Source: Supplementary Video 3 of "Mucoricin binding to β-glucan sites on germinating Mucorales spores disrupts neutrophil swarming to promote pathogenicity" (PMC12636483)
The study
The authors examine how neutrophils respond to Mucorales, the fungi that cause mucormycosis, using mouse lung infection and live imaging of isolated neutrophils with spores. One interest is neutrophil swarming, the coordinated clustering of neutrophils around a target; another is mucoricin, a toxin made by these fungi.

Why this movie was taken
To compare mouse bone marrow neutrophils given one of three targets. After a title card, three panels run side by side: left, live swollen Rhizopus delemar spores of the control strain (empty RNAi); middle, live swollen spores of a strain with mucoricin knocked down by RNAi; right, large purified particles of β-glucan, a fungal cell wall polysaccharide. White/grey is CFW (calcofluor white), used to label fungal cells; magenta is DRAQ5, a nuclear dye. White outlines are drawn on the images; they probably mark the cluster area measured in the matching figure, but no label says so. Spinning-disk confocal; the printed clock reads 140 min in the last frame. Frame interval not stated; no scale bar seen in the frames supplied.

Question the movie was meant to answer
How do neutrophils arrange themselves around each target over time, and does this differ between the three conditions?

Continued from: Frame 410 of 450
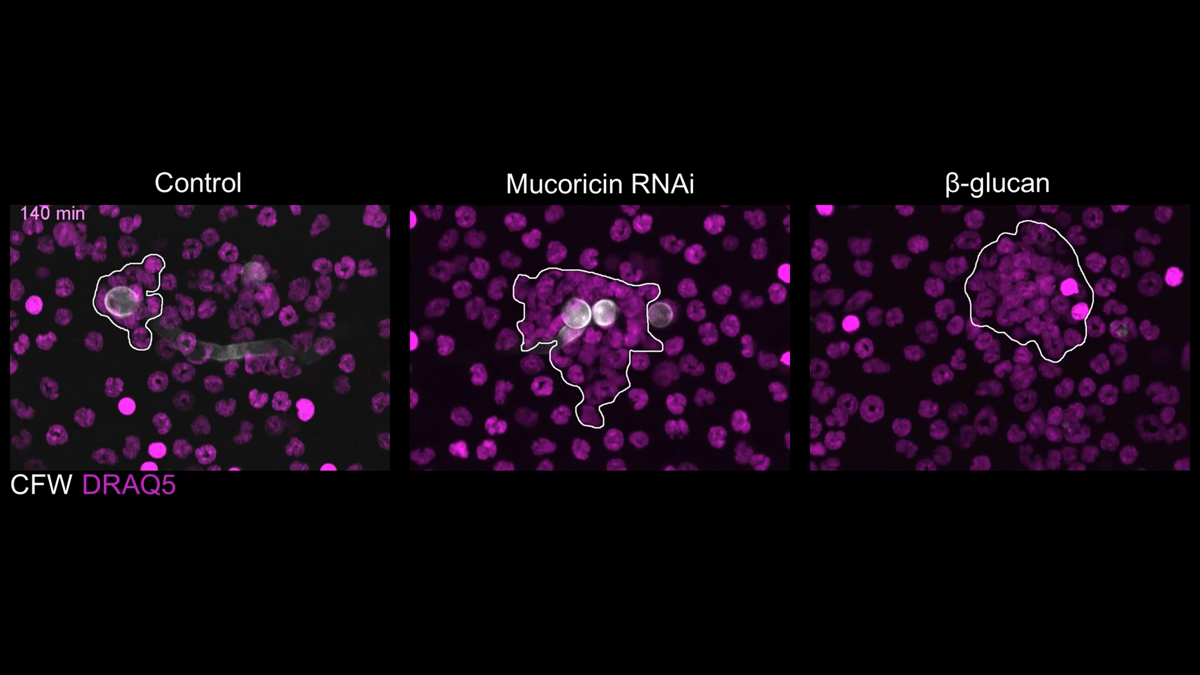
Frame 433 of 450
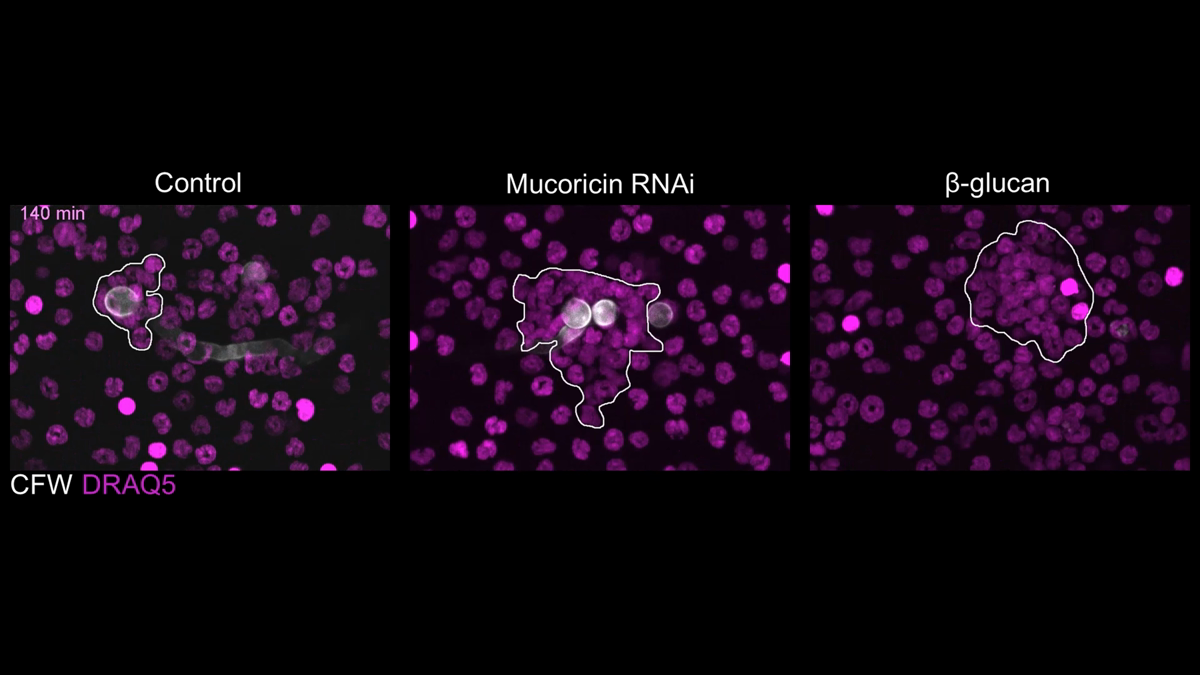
The neutrophils and fungi do not change: the clock stays at 140 min and every nucleus, spore and outline holds its place, so this is still the held final image and adds nothing about recruitment, swarm stability or killing.

The still view does correct my placing of the third knockdown spore beyond the pack. At this endpoint its wall abuts the swarm on one side, and a dim, out-of-focus neutrophil nucleus lies against the other, so neutrophils may be touching it on both sides although the outline leaves it out. It remains uncertain whether they adhere to it or are simply crowded beside it.

Among the separate neutrophils nearby, one two-lobed nucleus has small DRAQ5 specks beside it. This could be early nuclear fragmentation in a dying cell or thin lobes partly out of plane. Its neighbours look intact, so it is no evidence of widespread death around the swarm.

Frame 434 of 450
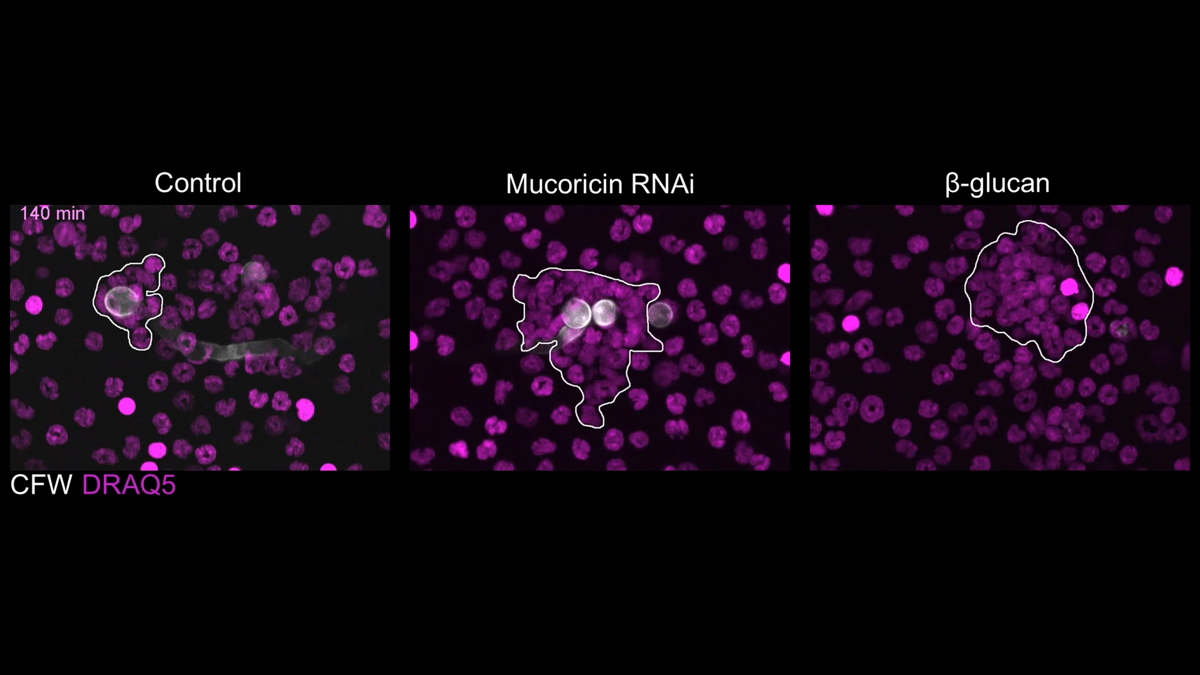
The neutrophils and fungi do not change: the clock stays at 140 min and every nucleus, spore and outline holds its place, so this is still the held final image and adds nothing about recruitment, swarm stability or killing.

The still view does weaken my claim that neutrophils beside the knockdown swarm are separate and not held by it. DRAQ5 marks only nuclei, and a neutrophil's cytoplasm and leading edge reach beyond its nucleus, so cells whose nuclei lie a small gap apart could still be touching. At least one intact nucleus sits directly against the swarm's margin yet is left outside the outline. The true edge of cell-to-cell contact is therefore probably less sharp than drawn, and a membrane or cytoplasmic label would be needed to tell attached neutrophils from passers-by.

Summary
Neutrophils that meet a target too large to engulf can recruit neighbours, in other systems through leukotriene B4 (PMC9576560) and chemokines, and pack into a swarm. All three fields start with similar numbers of neutrophils, and the fungi already carry germ tubes. Neutrophils already crowd the β-glucan core at 0 min; the rosette loosens and re-forms, enlarges by 40 min and persists with continual turnover. They begin packing beside the mucoricin-knockdown spore pair by 4 min, surround it by 12 min and are several cells deep by 16 min; that swarm is near full size by 32 min and holds its centre to 140 min while its margin shifts. Control neutrophils stay scattered until about 16 min, gather briefly at 24 to 28 min, loosen at 32 min, then build a fluctuating pack that lasts from about 44 to 88 min at roughly a third of the knockdown's area. From 92 min it shrinks to a collar on the spore, with changing groups elsewhere. The clusters therefore turn over, and differ in speed, density and persistence. The stillness after 140 min is a held image. No signal, death or killing readout is shown.

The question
The movie answers partly. In these fields, neutrophils cluster early and durably around the knockdown spores and β-glucan, but later, less and less durably around the control. Frames 208, 218 and 223 show the early divergence; 241 shows the control loosening; 257, 267 and 297 show its sustained pack; 335, 351 and 386 show its late collar; 396 and 434 show the endpoint, where the knockdown and β-glucan outlines cover about three times the control's area. The outlines omit control neutrophils near the second spore body and hypha, so they understate local recruitment there. Mucoricin limiting swarming is a reasonable reading, and scarce cells do not explain the gap, but one field per condition and unequal fungal size leave it unproven. Replicate fields and restoring toxin expression are needed.

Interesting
Control neutrophils build a pack slowly, hold it for about 45 minutes and then lose its outer cells while the collar on the spore stays. This could reflect fading attractant, receptor desensitization, weak adhesion or neutrophil death. I am fairly sure of the rise and fall, but unsure of its cause. DRAQ5 may miss deaths: in the study's movie of swollen *R. delemar* spores, neutrophils beside the fungus take up the dead-cell dye Sytox without turning bright and compact. Tracking single cells with Sytox, a leukotriene B4 sensor, and BLT1 or integrin blockade would test it.

Neutrophils pack around spore bodies more than along hyphae, in both strains, although hyphae are potent swarm targets in *Candida* (PMC12256248). From 104 min a few nuclei on the control hypha are bent into crescents against its wall, so single cells can attach there without drawing a swarm. Exposed glucan could differ between the two surfaces. I am moderately sure, because focus affects cell cover. Staining with soluble Dectin-1-Fc, blocking Dectin-1 or CR3, and z-stacks would help.

A CFW-positive fragment stays with what looks like one neutrophil nucleus near β-glucan from 104 min and travels with it late in the movie. The neutrophil may have engulfed it or hold it on its surface, suggesting that small pieces are handled individually while large particles draw clusters. I am moderately sure of carriage, but not of uptake. A membrane label, z-stacks, a pH-sensitive dye on the particles and graded particle sizes would test this.

